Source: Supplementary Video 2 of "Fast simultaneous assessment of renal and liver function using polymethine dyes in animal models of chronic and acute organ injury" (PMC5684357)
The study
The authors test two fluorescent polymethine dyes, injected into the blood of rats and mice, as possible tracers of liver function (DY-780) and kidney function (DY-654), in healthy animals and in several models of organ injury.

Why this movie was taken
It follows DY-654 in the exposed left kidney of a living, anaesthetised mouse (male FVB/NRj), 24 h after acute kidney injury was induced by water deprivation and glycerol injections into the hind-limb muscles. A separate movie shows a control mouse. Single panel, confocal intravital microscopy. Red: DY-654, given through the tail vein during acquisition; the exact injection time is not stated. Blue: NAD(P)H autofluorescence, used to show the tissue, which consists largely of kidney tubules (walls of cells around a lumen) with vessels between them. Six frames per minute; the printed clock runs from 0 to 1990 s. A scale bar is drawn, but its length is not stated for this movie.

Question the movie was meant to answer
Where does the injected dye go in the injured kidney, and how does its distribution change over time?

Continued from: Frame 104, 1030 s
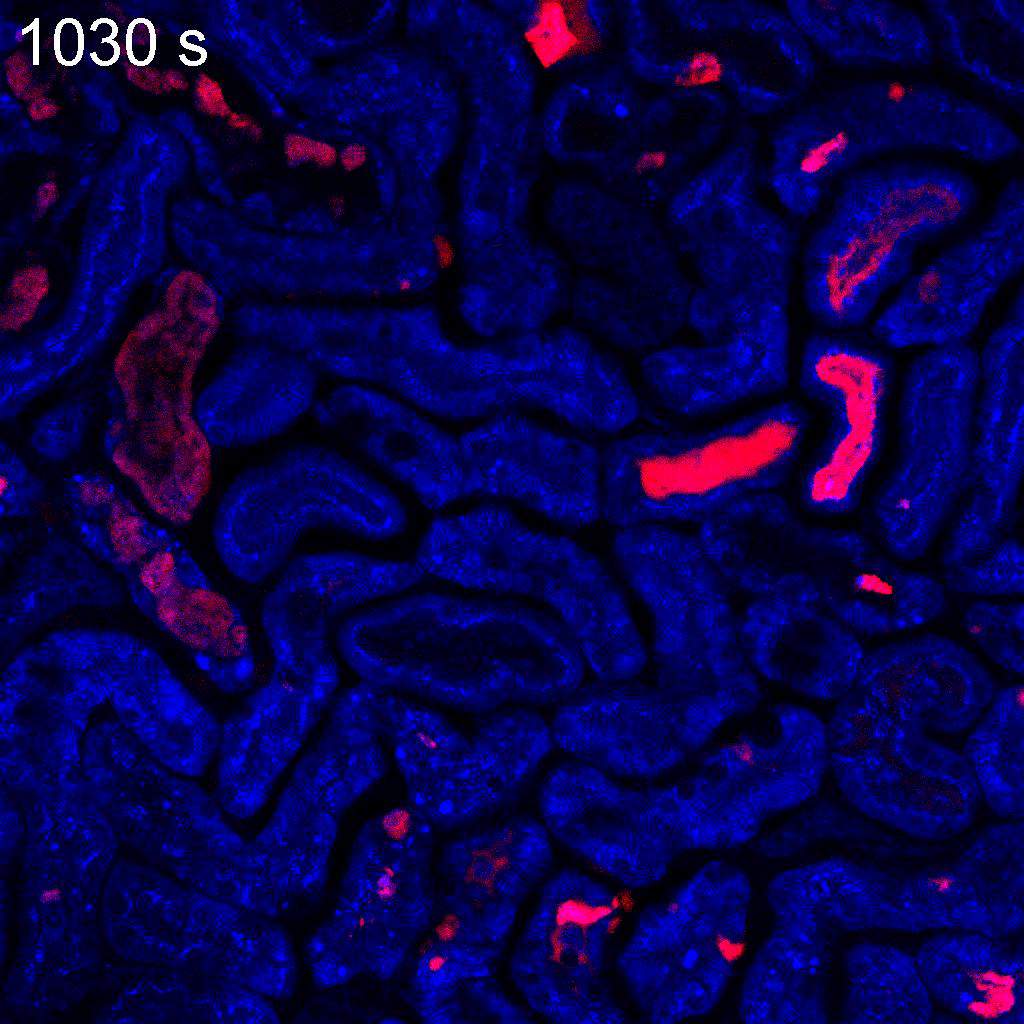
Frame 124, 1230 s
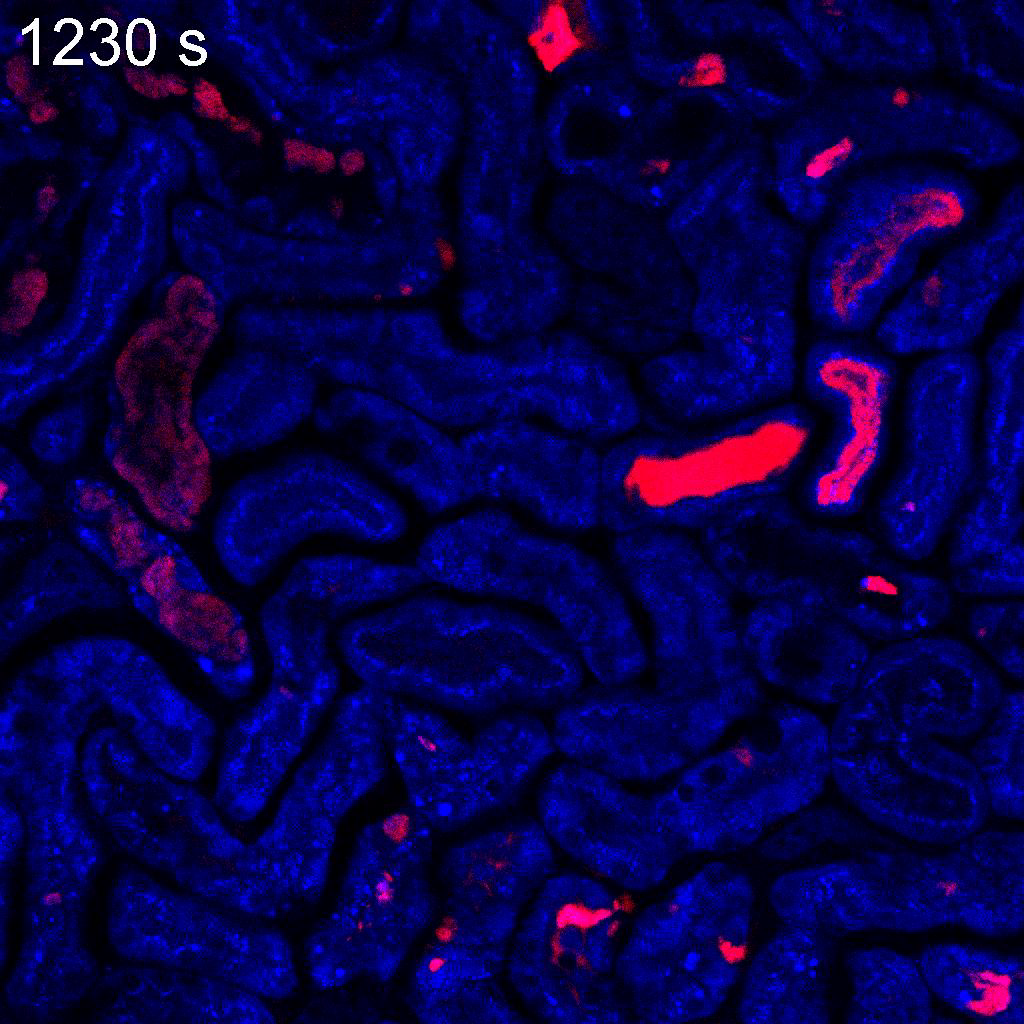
The injured kidney holds one dye-rich fluid column in place while faint, brief dye build-ups come and go in other nephrons. The tubule that opened by 1000 s narrows until about 1070 s, then widens and lengthens by 1100 s and stays distended to 1230 s. Inflow probably surged once, and fluid is now leaving slowly against downstream resistance; steady flow of equally dye-rich filtrate would look similar. Its wall remains unstained, so the dye is still luminal.

The C-shaped tubule behaves oppositely: faint dye builds in both arms to 1050 s, remains mainly in the upper arm at 1060 s and is gone from both by 1070 s. A sudden flush probably swept through within seconds, so this sequence does not reveal flow direction. The spindle-shaped tubule narrows again with faint dye at 1130–1160 s and reopens by 1170 s, repeating its earlier cycle.

In the upper curved tubule, dye strengthens at one end from about 1120 s, while the lower one regains a paler core, suggesting slow, uneven exchange. The NAD(P)H-poor tubule and its lumpy neighbour have faded to about half their peak or less, and no capillary pulse appears.

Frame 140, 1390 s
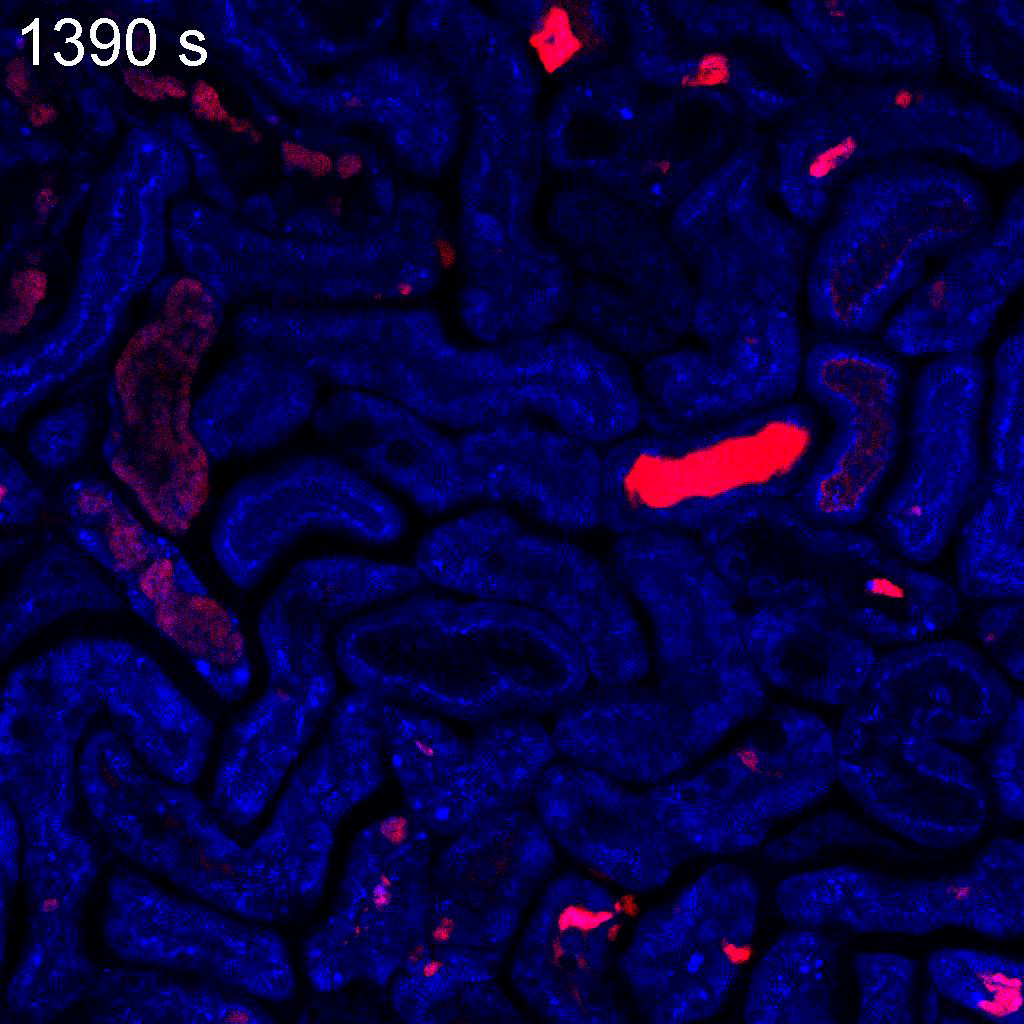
The injured kidney flushes the two curved tubules in sequence, and they now look like one winding nephron flowing from the upper to the lower. By 1270 s DY-654 fills the upper lumen and evens out the lower one, while a faint strand of dye bridges the gap between them. This probably shows a connecting bend grazing the focal plane.

At 1300 s the upper lumen is already clear, while the lower is clearing at the end nearest to it and still holds dye at its far end. An inflow of dye-poor fluid has therefore probably entered through the upper tubule, washing the older filtrate downstream and distending both lumens, which are nearly dye-free by 1310 s. A thin apical rim of dye lingers, which fits slower exchange within the brush border; the cell bodies stay unstained, arguing against substantial uptake. A weak refill builds to about 1360 s and drops abruptly by 1380 s, so delivery is still pulsatile.

The neighbouring dye column stays bright through all this, supporting stagnation or downstream resistance in its own segment. The C-shaped tubule remains clear, and the NAD(P)H-poor tubule and its lumpy neighbour keep fading but are still stained.

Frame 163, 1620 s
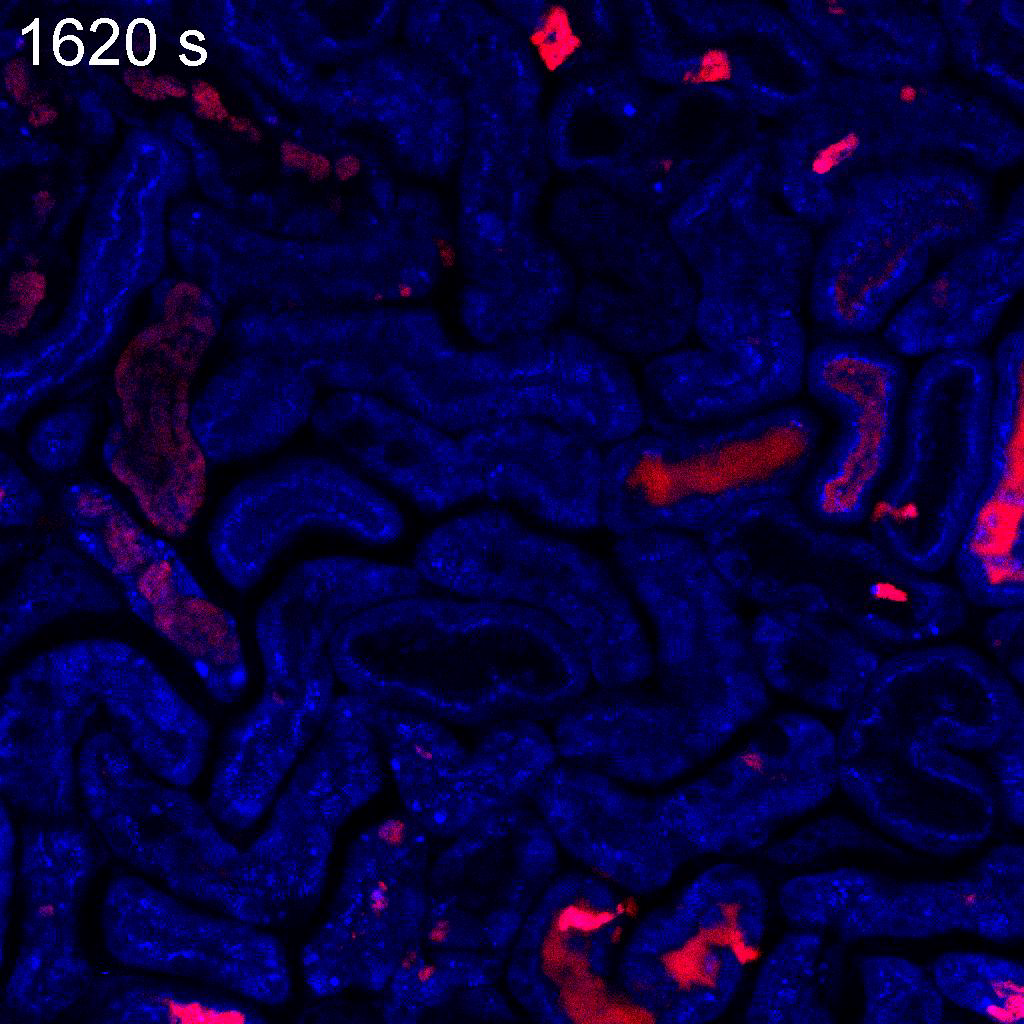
The injured kidney releases the long-held dye column, showing that it was delayed rather than permanently trapped. It stays bright through 1490 s, begins to dim by 1500 s and falls to about a fifth by 1520 s without its lumen closing, so dye-poor fluid has probably displaced or diluted the old filtrate; the end farthest from the curved tubules clears last. A weaker refill peaks by 1590 s.

As it dims, a nearby, previously closed slender tubule begins to fill from one end at 1520 s, peaks at 1540 s and opens into a wide, nearly dye-free lumen by 1600 s, leaving a compact deposit beside it. The tubule next to it at the field edge then brightens by 1620 s. This order could be one slug travelling along a winding nephron, but no continuous connection is visible.

The two curved tubules refill slowly together, peak near 1470 s and lose almost all their dye by 1480 s, then repeat smaller build-ups; gradual concentration followed by a sudden inflow would explain this. Dark round spots in the lower one's dye may be shed cells or debris. Near the bottom edge, dye spreads around persistent deposits in two neighbouring tubules, at 1580 s and then 1620 s, so those deposits do not fully block flow. The NAD(P)H-poor tubule and its lumpy neighbour remain stained, but at less than half their peak.

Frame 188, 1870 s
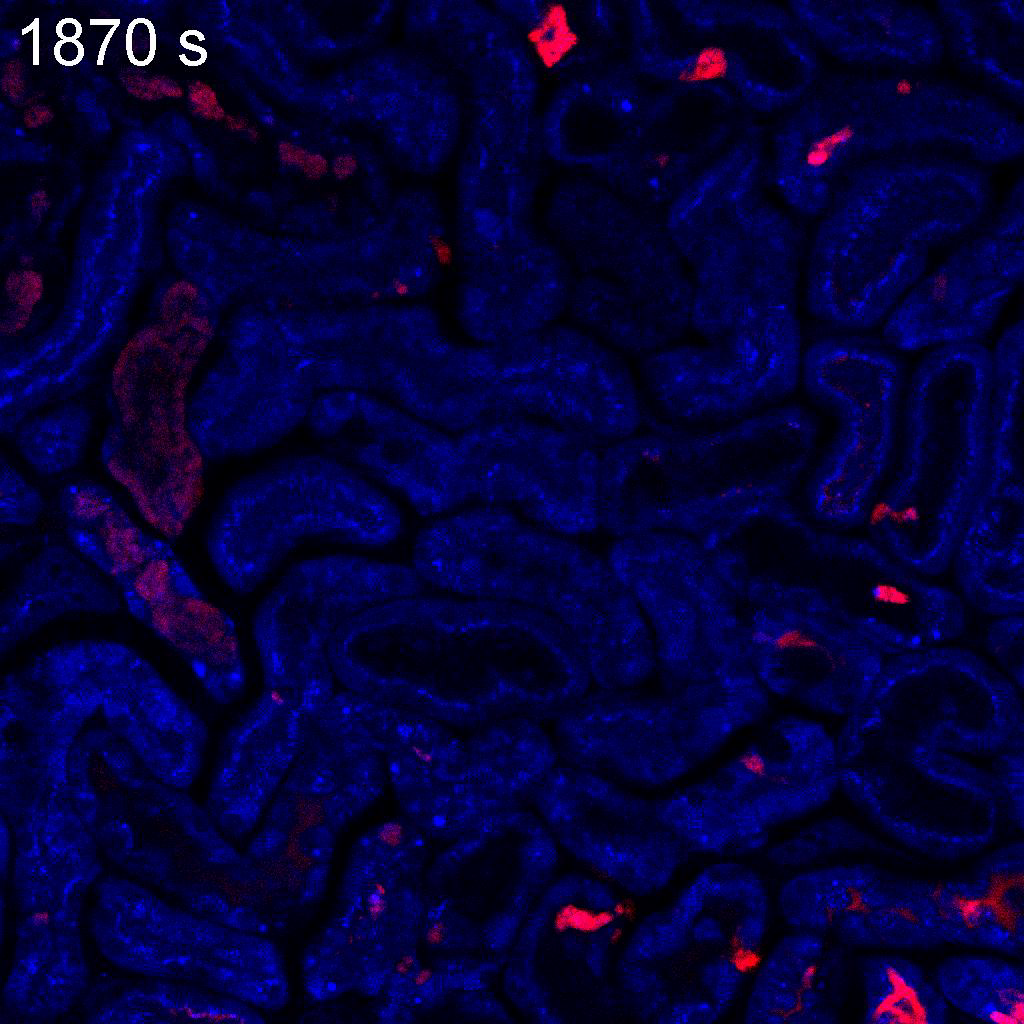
The injured kidney is washing out most of its mobile DY-654, leaving dye mainly in deposits and casts. The long-lived dye column fades by 1720 s, strengthens again around 1760–1770 s, then clears by 1840 s, leaving an open lumen. Dye-rich fluid was probably still arriving intermittently before dye-poor filtrate replaced it. The two curved tubules build up dye together three times, each time flushing abruptly, by 1670, 1730 and 1770 s; every cycle is weaker, again supporting their linkage and a shrinking dye supply.

Late pulses still move. A tubule near the lower corner fills at the field edge by 1700 s, and dye spreads inward by 1740 s around unstained rounded bodies, perhaps shed cells or debris. It then dims but leaves patches, suggesting partial obstruction. Two neighbouring deposit-bearing tubules lose their surrounding dye but keep compact deposits, separating mobile from retained dye within the same lumens.

Faint dye newly appears in a broad tubule toward the lower left after 1810 s, perhaps dilute filtrate. The NAD(P)H-poor tubule and its lumpy neighbour remain stained at about a quarter to a third of their peak, consistent with binding and slow release or bleaching; capillaries show no pulse.

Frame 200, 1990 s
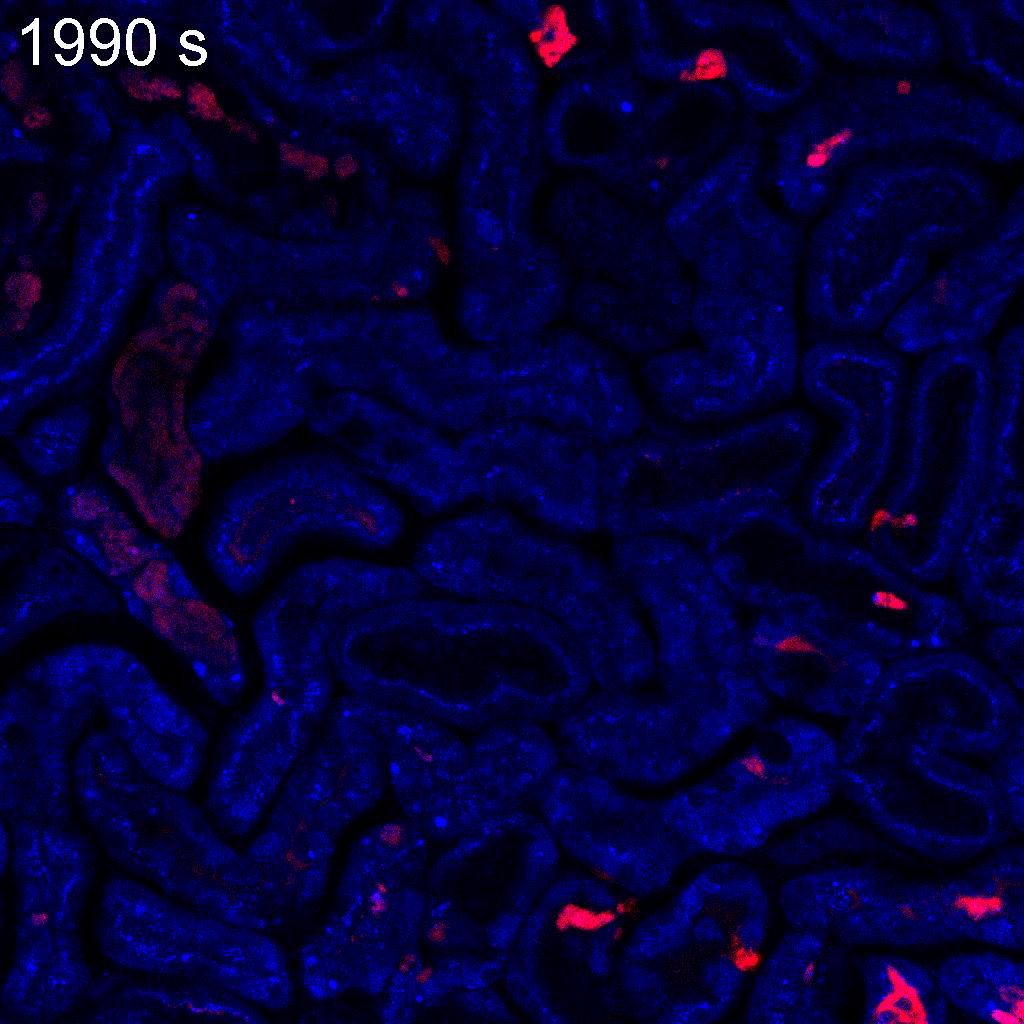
The injured kidney ends the movie still passing brief pulses of dye, while a separate pool of DY-654 is only slowly lost. The short arched tubule beside the two persistently stained ones is dye-free at 1870 s, is full at 1880–1890 s and has nearly cleared by 1900 s. Its filtrate is therefore mobile even though its neighbours hold dye. Unstained rounded gaps within the pulse may be shed cells or debris, but they did not block flow. The wall stays unstained, and only a faint luminal trace comes and goes later.

The broad lower-left tubule loses most of its faint dye as its lumen narrows. Dilute filtrate has probably drained from it, so lumen closure does not always concentrate dye. Near the lower corner, patchy dye shrinks toward a compact deposit, suggesting that the looser fraction washed away.

Capillaries show no new pulse. The NAD(P)H-poor tubule and its lumpy neighbour are still stained about 30 min after dye arrival, at roughly a fifth to a third of their peak. This fits dye bound to casts or dead cells and slowly released, although bleaching could contribute. Most surviving epithelium shows no clear uptake, so the dye mainly reports filtration and uneven, nephron-by-nephron clearance.

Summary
In this kidney, plasma should be filtered in glomeruli (not visible here), flow through tubule lumens and be processed by their epithelium. NAD(P)H showed uneven tissue from the start. Imaging was interrupted at 10–70 s without visible lasting damage. DY-654 reached scattered peritubular capillaries at 80–90 s, fell to below a tenth of that signal by 120 s, then returned in weaker waves at 130–140, 180–190 and 240 s. It appeared in some lumens from 90 s, so some nephrons probably still filtered.

Transit was uneven and pulsatile. One group of tubules filled suddenly at 570–580 s, and the C-shaped tubule refilled by 710 s and largely flushed by 810 s. One dye column stood from 1000 s until about 1500 s, then partly refilled before clearing by 1840 s. The two curved tubules repeatedly filled and flushed, the upper before the lower at 200–250 and 1300 s, as if one nephron ran through both. By 1990 s most mobile dye had gone and many lumens were open. Compact deposits remained, as did the NAD(P)H-poor tubule and its lumpy neighbour, faded to roughly a fifth to a third of their peak stain.

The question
Largely answered for this field. DY-654 goes from capillaries into selected lumens, moves through them in delayed pulses, and mostly clears by 1840–1990 s. A smaller pool persists in cast-like deposits and two stained tubules. Most surviving epithelium shows no diffuse uptake, so clearance looks mainly luminal.

The control mouse separates some features. There, dye filled capillaries across most of the field, about ten times the area seen here, and stayed for about two minutes, so sparse and brief capillary filling is the clearest difference. But its tubules also filled in waves, one bright column lasted over 700 s, and some dim profiles stayed unstained; none of these alone indicates injury. Dose, injection speed and display settings may differ, and one superficial field per mouse cannot represent the kidney. Filtration itself, excretion in urine and the injection time are not shown.

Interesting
1. The spindle-shaped tubule closes near 890, 1000 and 1145 s, and the capillaries refill about every 50 s early on. The cycling is fairly certain, its cause is not. Tubuloglomerular feedback in rats cycles at about 25–67 s (PMC10713540), which fits the capillary waves better than the slower lumen closures; staged injection or transient blockage are alternatives. Imaging several times per second with a freely filtered dextran, a recorded pump injection, and furosemide would help.

2. One NAD(P)H-poor tubule stains from its rim as the capillaries refill, while another dim one stays nearly unstained, like dim profiles in the control. The first may be dead and leaky, the second a different segment. The contrast is clear, the identities are guesses. Propidium iodide, segment markers and myoglobin staining of the same field could separate them. Scanning less often would show whether the slow fading is dye release or bleaching.

3. Many lumens, including the spindle-shaped and C-shaped ones, are wider at 1990 s than at 0 s. More lumens also open during the control movie, so injected fluid or the preparation may contribute as well as injury. I am moderately sure, since focus may have shifted. Z-stacks, vehicle-injected mice and tubular pressure measurements would test it.

